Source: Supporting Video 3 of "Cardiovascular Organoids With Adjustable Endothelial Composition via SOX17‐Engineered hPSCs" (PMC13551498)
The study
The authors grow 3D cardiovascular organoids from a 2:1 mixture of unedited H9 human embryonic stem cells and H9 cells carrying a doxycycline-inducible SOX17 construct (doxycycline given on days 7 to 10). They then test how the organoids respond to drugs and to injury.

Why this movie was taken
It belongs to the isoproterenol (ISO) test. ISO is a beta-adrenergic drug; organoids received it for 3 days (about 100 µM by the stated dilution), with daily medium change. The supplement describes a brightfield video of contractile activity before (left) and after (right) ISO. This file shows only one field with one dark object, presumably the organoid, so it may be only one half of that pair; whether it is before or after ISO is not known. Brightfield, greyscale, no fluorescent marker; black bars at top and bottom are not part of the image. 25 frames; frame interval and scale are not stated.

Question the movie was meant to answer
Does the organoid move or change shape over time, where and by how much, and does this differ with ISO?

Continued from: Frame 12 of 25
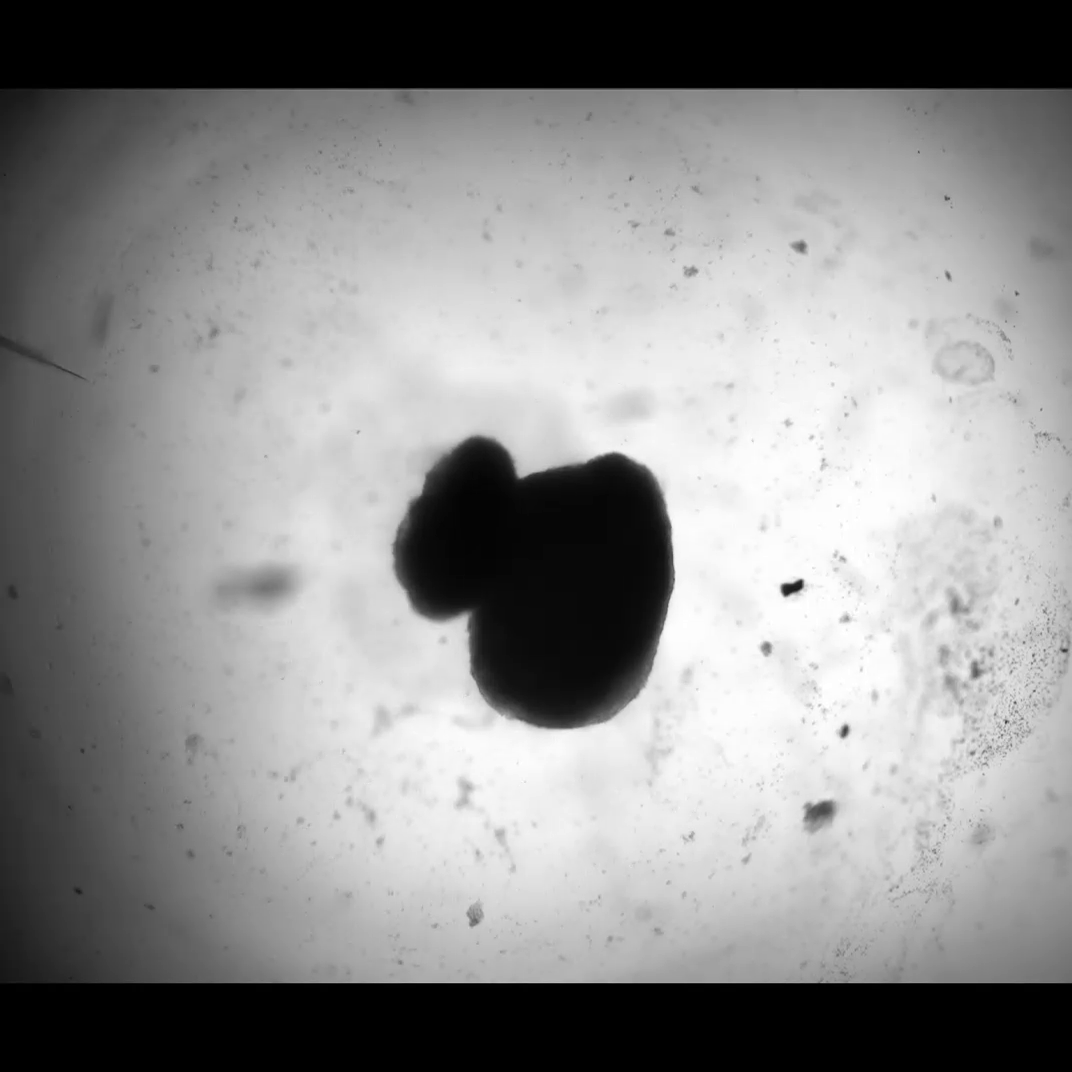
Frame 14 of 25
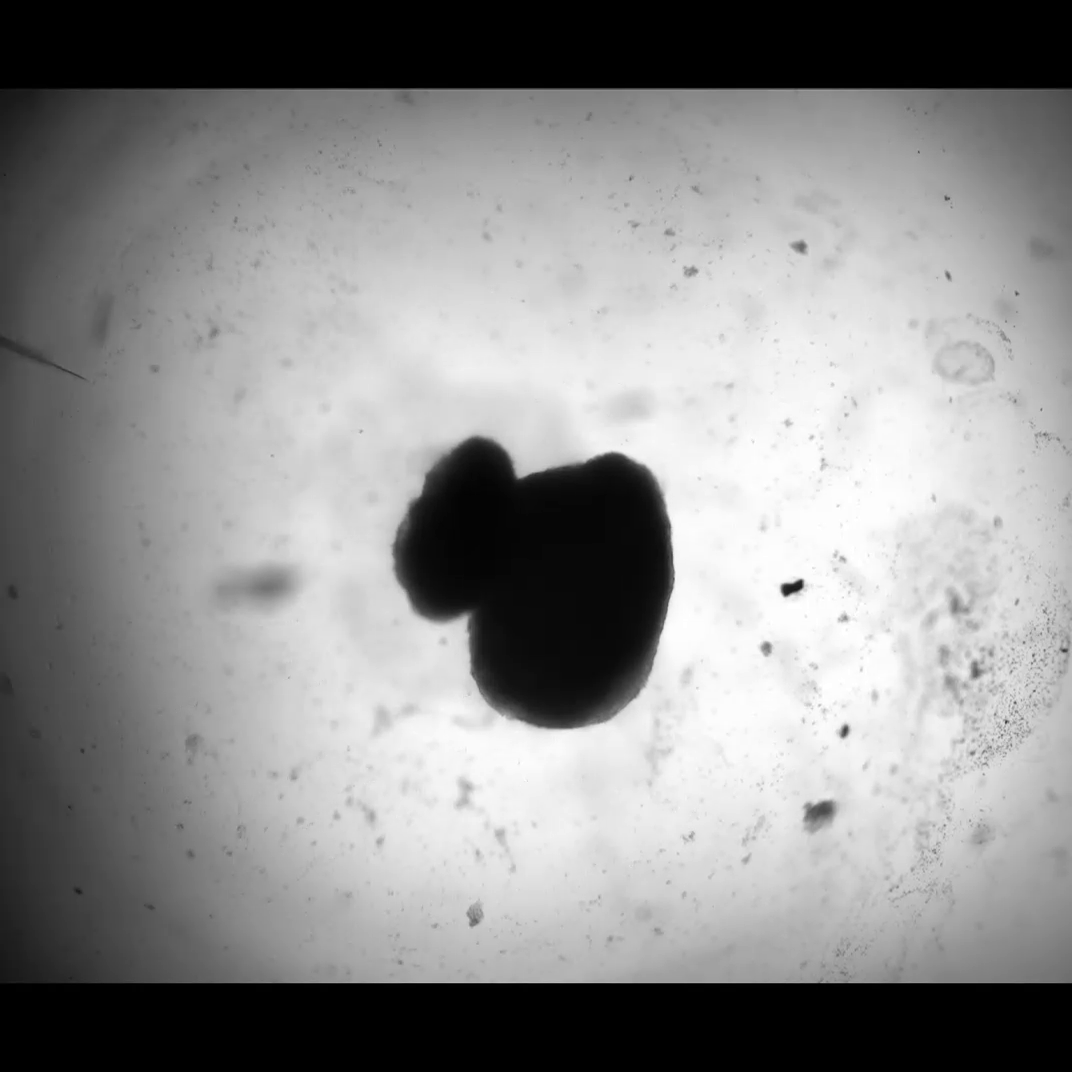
The organoid has recoiled a second time, which makes a repeating weak beat more likely. The tip of the smaller lobe, the upper cleft and the upper shoulder of the large body stay near their displaced positions for one frame, then slip back toward the smaller lobe's outer side, and the lobe's lower edge settles slightly. The lower pole stays in place, and the loose speck keeps creeping the other way, so neither a field shift nor medium flow explains the return.

This probably marks relaxation, as SERCA clears cytosolic calcium, cross-bridges detach and stretched tissue springs back. The two recoils are about six frames apart, a first hint of a period, though two cycles cannot establish regularity and sampling may miss the peaks. Because the cleft moves with both lobes and barely changes shape, hidden muscle may be rocking the upper tissue, with little local shortening at the rim. The small excursion still cannot reveal ISO status.

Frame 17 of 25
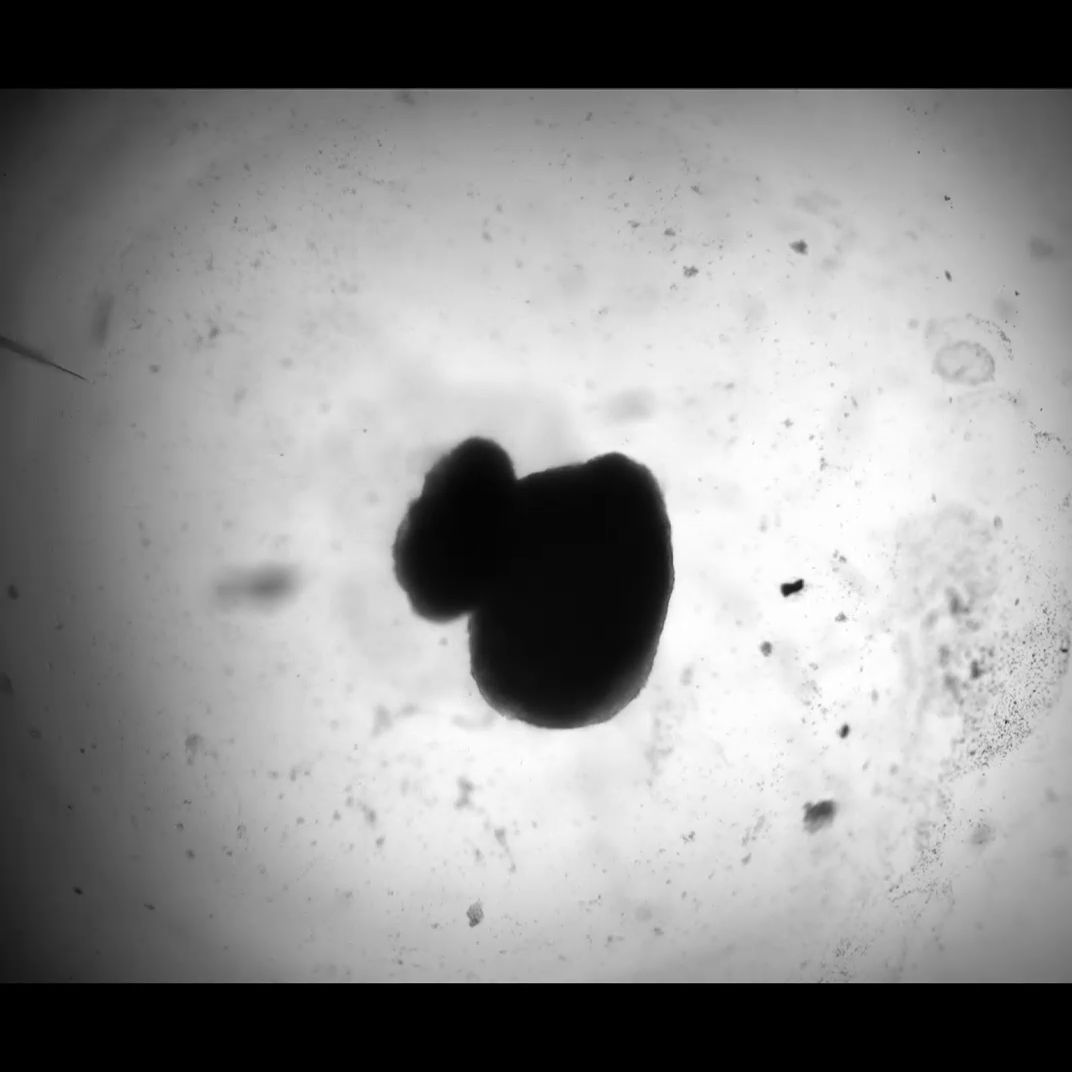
The organoid returns to a resting phase after its second probable beat, and a third may be about to start. The smaller lobe, both clefts and the large body's shoulder hold near their recoiled positions through frame 16, and the lower pole stays anchored. At frame 17 the smaller lobe tilts slightly outward and down, away from the large body, while the large body's upper margin sinks a little near its shoulder. The same small dip came just before both earlier swings. Loose specks near the smaller lobe keep drifting the same way at an even pace, so flow does not explain the tilt.

The pause after recoil fits diastole, when cardiomyocyte calcium is low and the sarcomeres have relaxed; that state is inferred. The dip is probably early shortening in the large body that lets the lobe tip outward before it is pulled round. With the earlier swings five frames apart, a regular pacemaker should bring the next one about now or within the next frame or two. A repeat would strengthen the case for rhythm, while a longer pause would suggest irregular firing or passive rocking. ISO status remains unresolved.

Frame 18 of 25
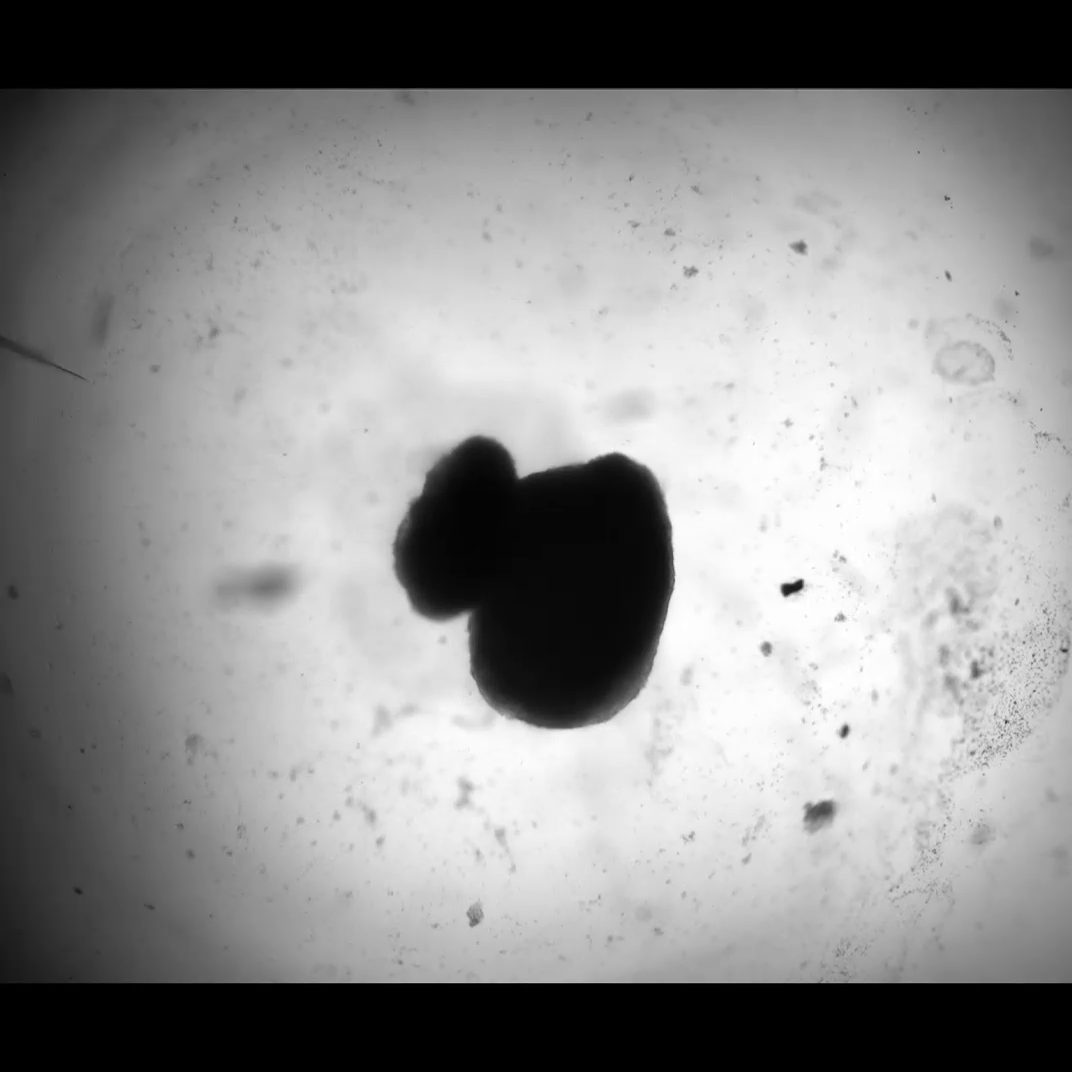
The organoid is probably in its third weak beat, close to when the earlier two predicted. The smaller lobe swings toward the large body together with the upper cleft, its lower edge lifts, and the upper and middle far flank of the large body pushes outward. The lower pole stays in place, so the upper tissue again turns over a nearly still base. Loose specks drift the same way, but they keep an even pace through swings and recoils alike, so flow alone does not explain this repeat.

Three swings five and six frames apart favour a pacemaker-driven rhythm over chance wobbling. Spontaneously depolarising cardiomyocytes probably fire, and gap junctions carry the action potential to coupled neighbours whose calcium release shortens them together. The upper tissue moves most and the base least, which fits leverage by hidden muscle. The dip at the large body's upper margin before each swing hints that the muscle lies there, but the opaque core hides it. The movement is only about half a percent of the organoid's width, a third recoil has yet to appear, and ISO status is still unknown.

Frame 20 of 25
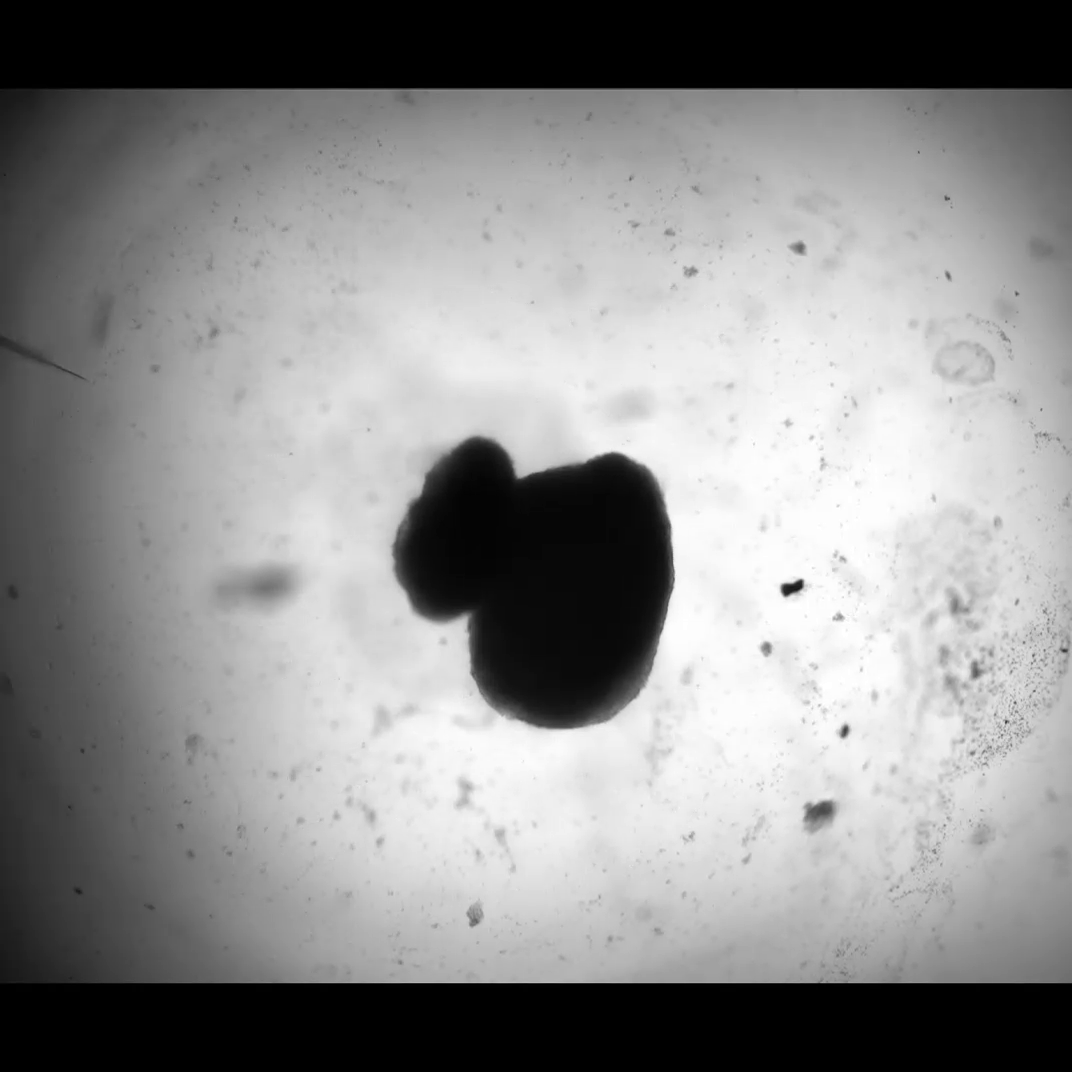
The organoid has recoiled a third time, completing the beat whose main swing came at frame 18. The smaller lobe's tip, the upper cleft and the large body's shoulder slip back toward the lobe's outer side, and the lobe's lower edge settles. The lower pole stays anchored, and loose specks beside the lobe keep drifting the opposite way, so flow does not carry the tissue back.

Three excursions with three recoils, each five or six frames apart, now make a fairly regular rhythm the best reading. A pacemaker group of cardiomyocytes probably drives it, with relaxation following as calcium is cleared. The tissue rises into each swing within about one frame but returns over two: here about two thirds of the displacement is gone after one frame and nearly all after the second. A fast rise and slower return suit muscle better than passive rocking. Beta-adrenergic signalling would normally speed up relaxation, but the unknown frame interval leaves it untimed. The similar small excursion each time suggests that the same muscle region is recruited, still rocking the upper tissue more than reshaping it. Without the paired recording, neither rate nor strength can be tied to ISO.

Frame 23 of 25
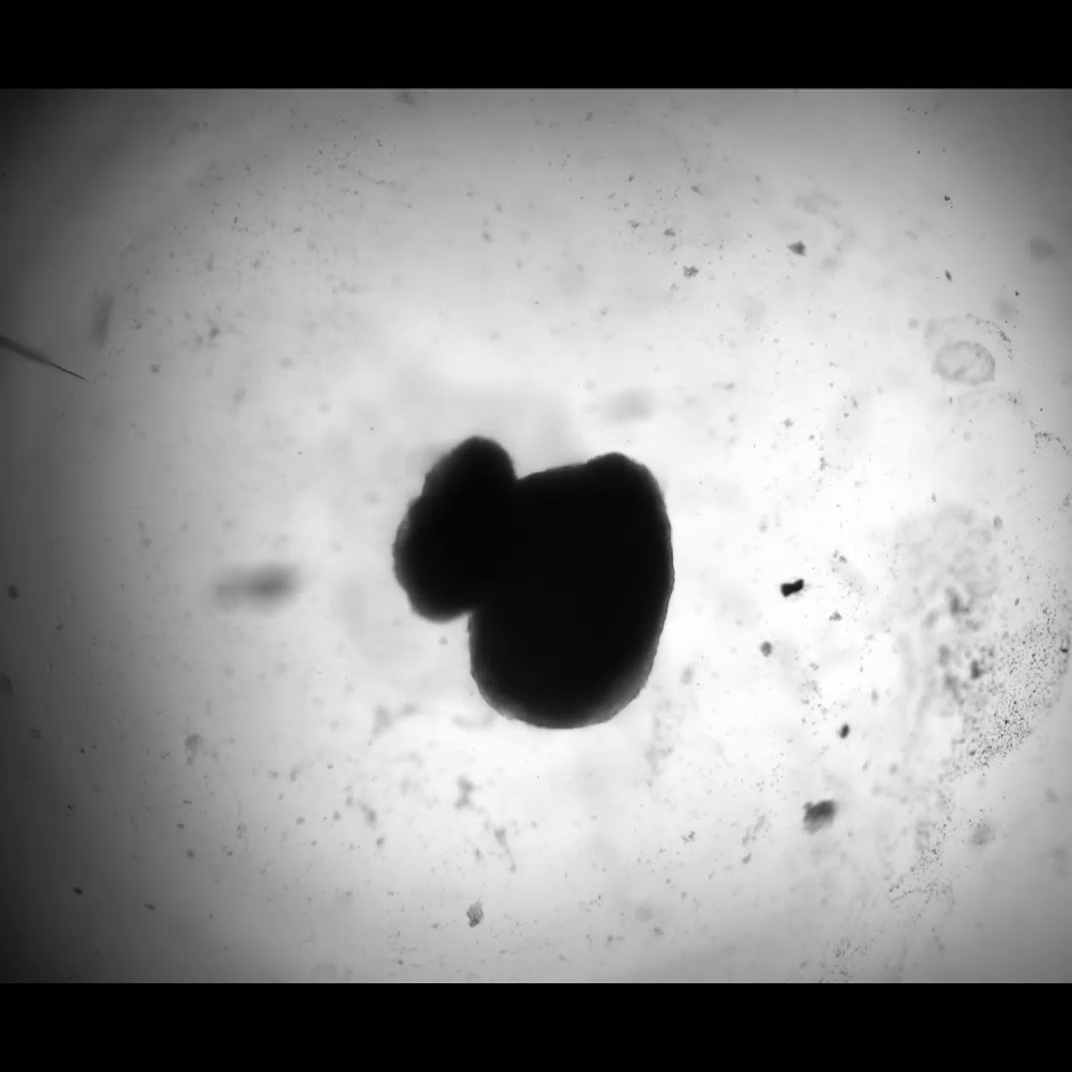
The organoid rests again after its third probable beat, and the large body then begins to move. The smaller lobe's tip and lower edge stay close to their recoiled positions, and the lower pole stays anchored. The large body's upper margin holds until frame 22, then sinks slightly near its shoulder at frame 23, as it did just before each earlier swing; the lobe's tip has not yet followed. The loose speck above the lobe keeps creeping toward the large body at an even pace, so the medium does not explain this dip.

A third pause of similar length fits a repeating pacemaker cycle: cardiomyocytes probably sit in diastole with calcium low and sarcomeres relaxed, while spontaneously active cells drift back toward threshold. Earlier swings at frames 7, 12 and 18 predict the next around frame 24, and the dip arrives on time. Because the large body's upper margin moves while the lobe tip is still, excitation or shortening may begin in the large body and reach the lobe later, or the lobe may only be dragged along. The tissue seems to spend longer at rest than displaced, but coarse sampling could miss parts of each beat. Return to nearly the same outline suggests elastic recoil with no lasting shape change. None of this shows whether ISO is present.

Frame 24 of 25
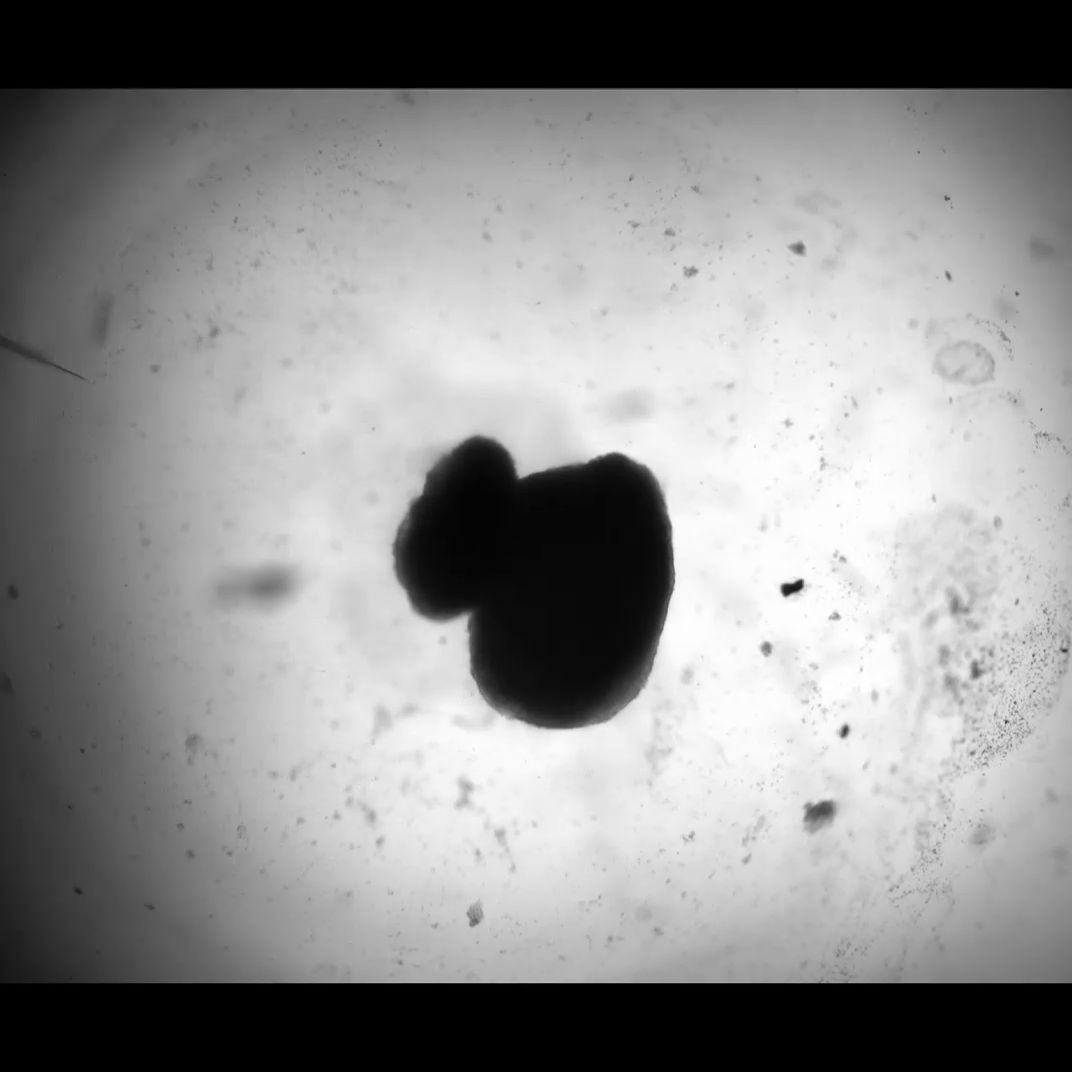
The organoid is probably making a fourth weak beat, at about the frame its earlier rhythm predicted. The smaller lobe's tip and the upper cleft swing toward the large body, the lobe's lower edge lifts nearly as far as before, and the upper and middle far flank of the large body pushes outward. The lower pole and the settled debris stay in place, so the upper tissue again turns over a nearly still base.

Main swings at frames 7, 12, 18 and 24 are spaced five, six and six frames apart, which strengthens the case for a pacemaker. Probably one spontaneously active group of cardiomyocytes fires each time and recruits the same coupled muscle, since the pattern of movement repeats closely with no clear weakening. The large body's upper margin dipped one frame earlier, before the lobe swung, which again points to muscle in the large body. The movement is still only about half a percent of the organoid's width, its recoil has not been seen, and hidden muscle, stiff stroma or poor coupling could each keep it small. This steadiness fits either ISO status.

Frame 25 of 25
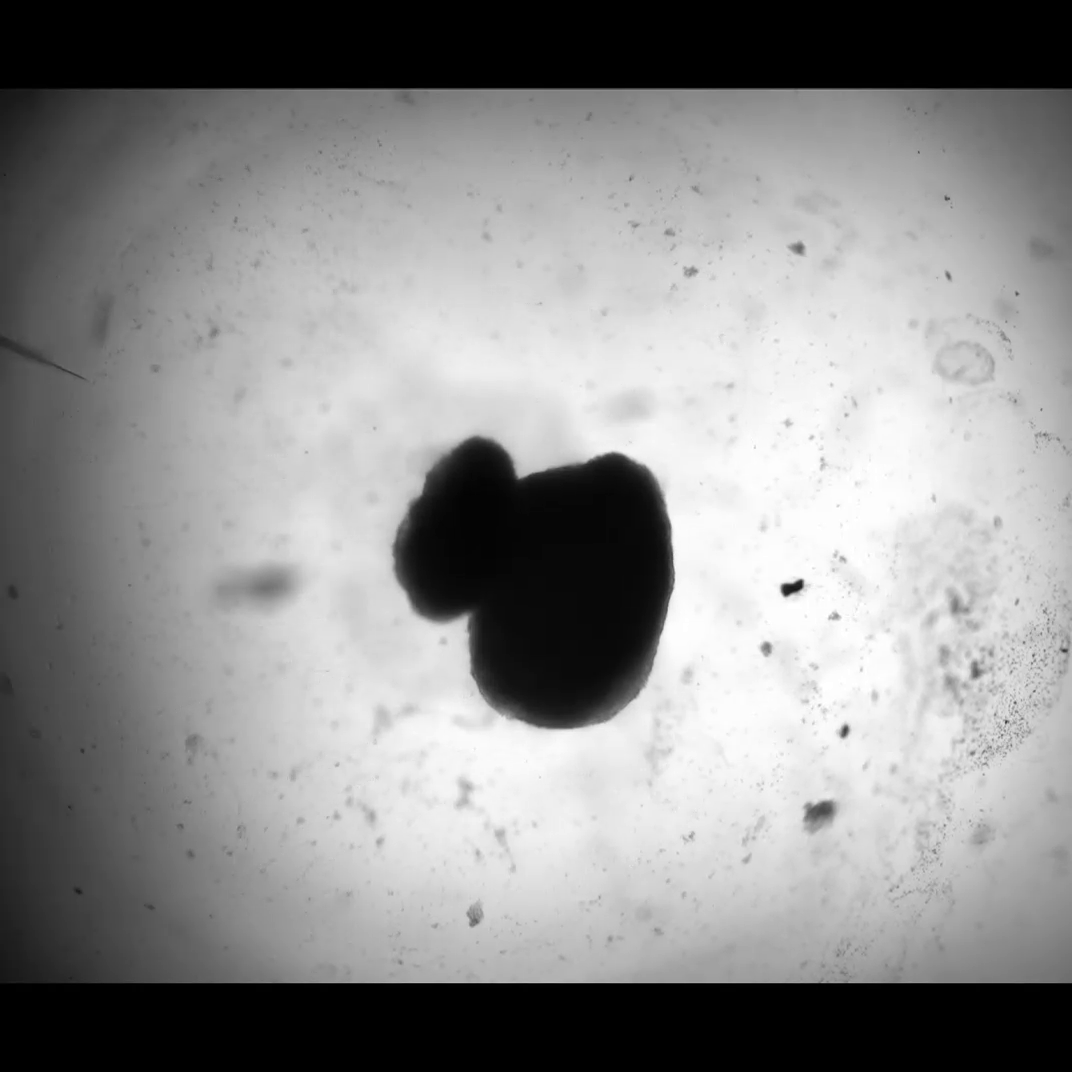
The organoid is recoiling a fourth time from the probable beat of one frame earlier. The lobe's lower edge has settled completely, while the smaller lobe's tip, the upper cleft and the large body's shoulder and far flank have given back most of their displacement; about a third remains when the movie ends. The lower pole stays anchored, and loose specks beside the lobe drift the opposite way, so neither a field shift nor flow explains the return.

Four excursions, each followed by recoil and spaced about six frames apart, make pacemaker-driven beating the best reading. Each movement is tiny, but it is several times larger than the jitter at rest and follows nearly the same pattern every time. Relaxation probably follows calcium clearance and cross-bridge release, with stretched tissue springing back. The upper tissue rocks over a nearly still base, and after the earlier beats it regained nearly the same outline, so the movie shows small, regional motion without lasting shape change. Hidden muscle probably drives it, perhaps in the upper large body, but its location and true force remain unknown. Without the frame interval and paired recording, any ISO effect on rate, strength or relaxation stays unresolved.

